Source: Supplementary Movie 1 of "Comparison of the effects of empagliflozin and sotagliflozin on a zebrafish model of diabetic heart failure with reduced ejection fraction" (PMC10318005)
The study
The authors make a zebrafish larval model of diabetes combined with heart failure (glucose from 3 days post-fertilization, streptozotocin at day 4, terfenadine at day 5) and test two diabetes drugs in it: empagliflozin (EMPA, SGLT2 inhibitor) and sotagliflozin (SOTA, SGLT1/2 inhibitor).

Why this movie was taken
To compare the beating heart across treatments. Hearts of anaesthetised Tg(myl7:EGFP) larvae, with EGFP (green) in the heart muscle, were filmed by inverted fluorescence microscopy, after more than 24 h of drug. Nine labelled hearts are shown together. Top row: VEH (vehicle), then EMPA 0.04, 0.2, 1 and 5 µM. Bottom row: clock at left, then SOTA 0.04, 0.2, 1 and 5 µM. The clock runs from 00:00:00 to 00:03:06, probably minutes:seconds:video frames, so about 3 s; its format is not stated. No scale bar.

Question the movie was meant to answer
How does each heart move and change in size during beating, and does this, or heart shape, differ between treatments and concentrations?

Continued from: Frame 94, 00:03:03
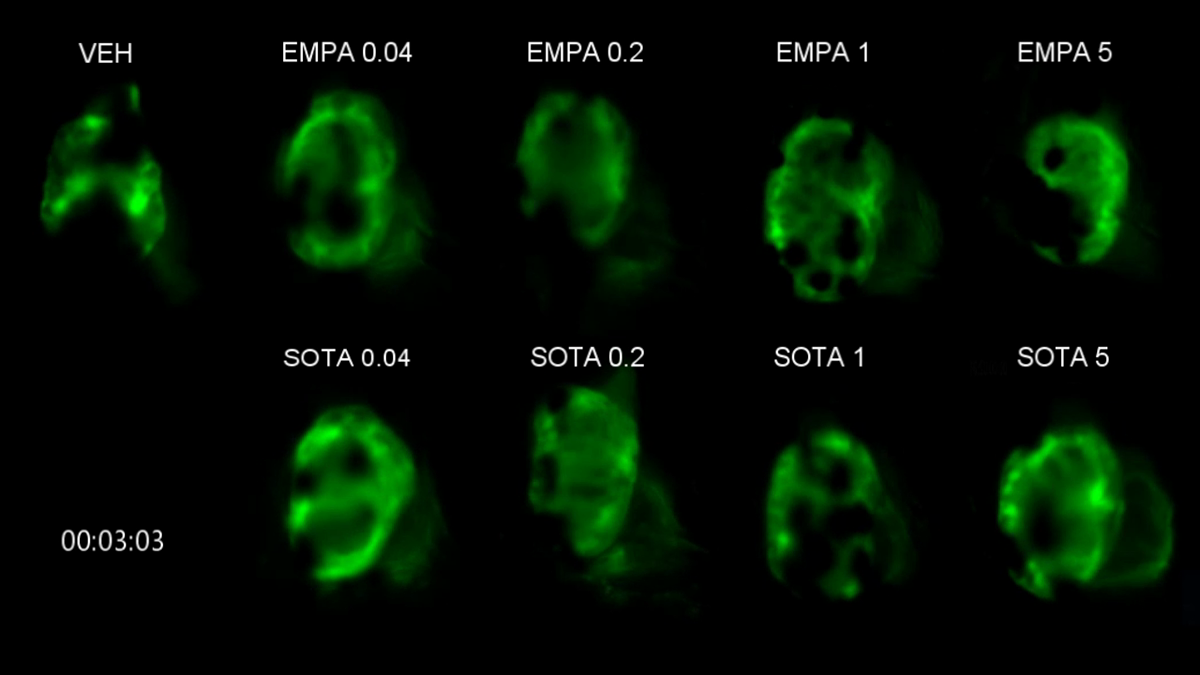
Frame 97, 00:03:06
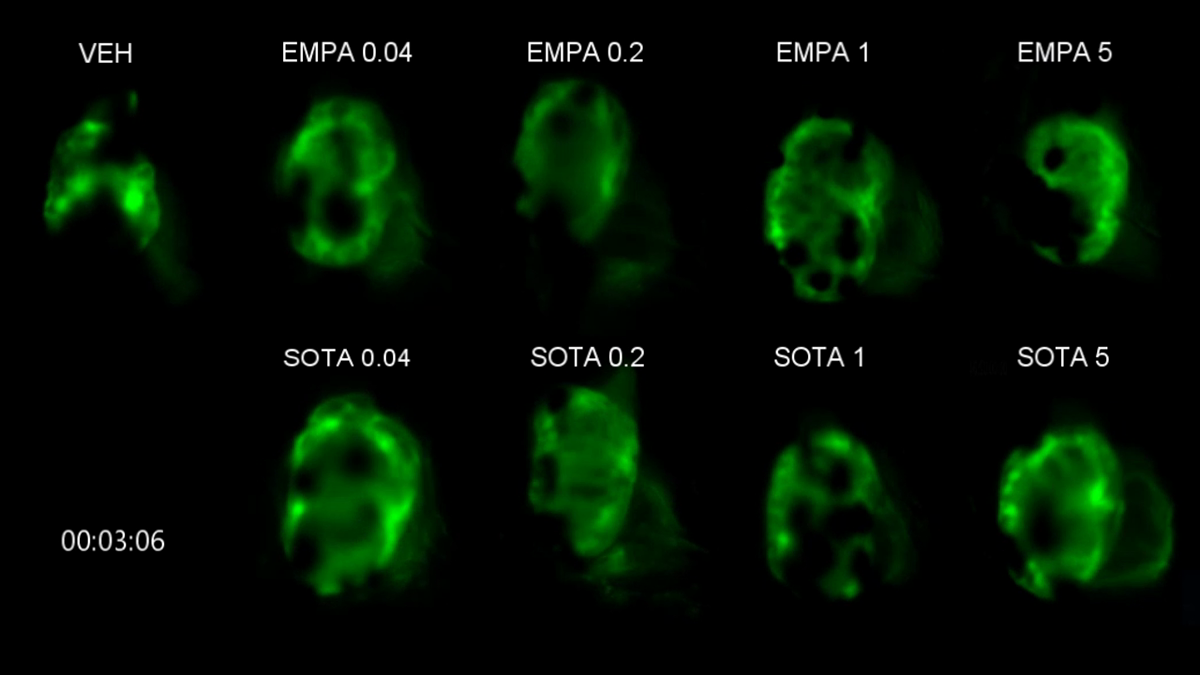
Ventricular relaxation begins in SOTA 0.04, whose wall spreads outward at its upper end and flanks and dims in the middle by 03:06, as expected when myocytes lengthen and blood re-enters. A thin outer rim again separates from brighter inner muscle during filling, as at 00:29, which favours compact wall over trabeculae, though blended moments remain possible. EMPA 0.2 also dilates and dims at its upper end, but its lower tip draws up slightly, so part of this is displacement or uneven relaxation. EMPA 0.04 contracts modestly.

The visible vehicle muscle draws together again, shortening by about a seventh from its last full stretch, roughly 16 to 20 frames after its previous contraction. Its rhythm falls between the faster treated hearts, such as SOTA 0.2, and the slower ones, such as EMPA 1. The other five hearts show identical images, so their phase cannot be judged.

Across the movie, EMPA 1, EMPA 5, SOTA 1 and SOTA 5 change size strongly, but the visible vehicle muscle shortens at least as much as EMPA 0.04, SOTA 0.04 or SOTA 0.2. With pigment masking the vehicle heart and one larva per condition, weak vehicle contraction and its rescue are not established.

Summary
In each heart, atrial muscle contracts to finish filling the ventricle, then ventricular myocytes shorten and eject while the atrium refills. myl7-driven EGFP shows this as a reciprocal change: the chamber that shortens becomes compact and bright, and the one that stretches becomes wide and dim. SOTA 5 shows it best, filled at 01:17 and 02:14 with a small atrium, and contracted at 00:29 and 02:22 beside a large, thin-rimmed one. Its systoles average 14 clock frames apart, about two per second if playback is real time. SOTA 0.2, EMPA 0.04, SOTA 0.04 and EMPA 0.2 cycle every 13 to 16 frames, the vehicle every 19, EMPA 5 and SOTA 1 every 21 to 22, and EMPA 1 every 27. Each heart's image is renewed only every four or five frames, which limits all timing.

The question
The movie answers it only partly. The vehicle's bent arch is probably an oval ventricle masked by melanophores: its outer edges move with each beat while the edges of its dark gaps hardly do. Its visible muscle shortens by about 14% or more between 01:04 and 01:12, or 02:11 and 02:20, no less than EMPA 0.04, SOTA 0.04 or SOTA 0.2. EMPA 1 (01:05 against 01:17), EMPA 5, SOTA 1 and SOTA 5 change size more than the 0.04 µM hearts, a hint that 1 and 5 µM move most. Slow beats in three of these four also allow longer filling, so stroke and rhythm are confounded. I see no consistent difference between the drugs. With one heart per condition, differing views, pigment, no scale bar and no unstressed control, neither vehicle failure nor rescue is shown.

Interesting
First, EMPA 1's atrium contracts twice per ventricular beat. It brightens at 00:24, 01:21 and, weakly, 02:18 while the ventricle is still partly contracted, and again at 01:05, 02:02 and 02:29, when the ventricle fills and then ejects. SOTA 1 shows extra atrial beats too, clearest at 01:29. This fits 2:1 atrioventricular block, which terfenadine causes in zebrafish larvae (PMC3620317, PMC8533351); there the ventricle stayed contracted through the missed beat, probably refractory from a long plateau. I am fairly confident of the extra atrial beats, less that terfenadine is the cause. Paired atrial and ventricular voltage traces, with and without terfenadine and drug, would test it.

Second, EMPA 1 shortens its upper end before its lower end (00:12, 01:09, 02:06, 03:03), and SOTA 0.2 also relaxes upper end first. This probably reflects a fixed activation path along the wall, though tilt could contribute. High-speed calcium imaging would test it.

Third, crosswise ridges spread apart when SOTA 0.2 and SOTA 5 fill (01:17, 02:14). They are probably trabeculae. I am unsure of any drug effect; light-sheet imaging of many unpigmented larvae at matched phase, including unstressed controls, would test it.

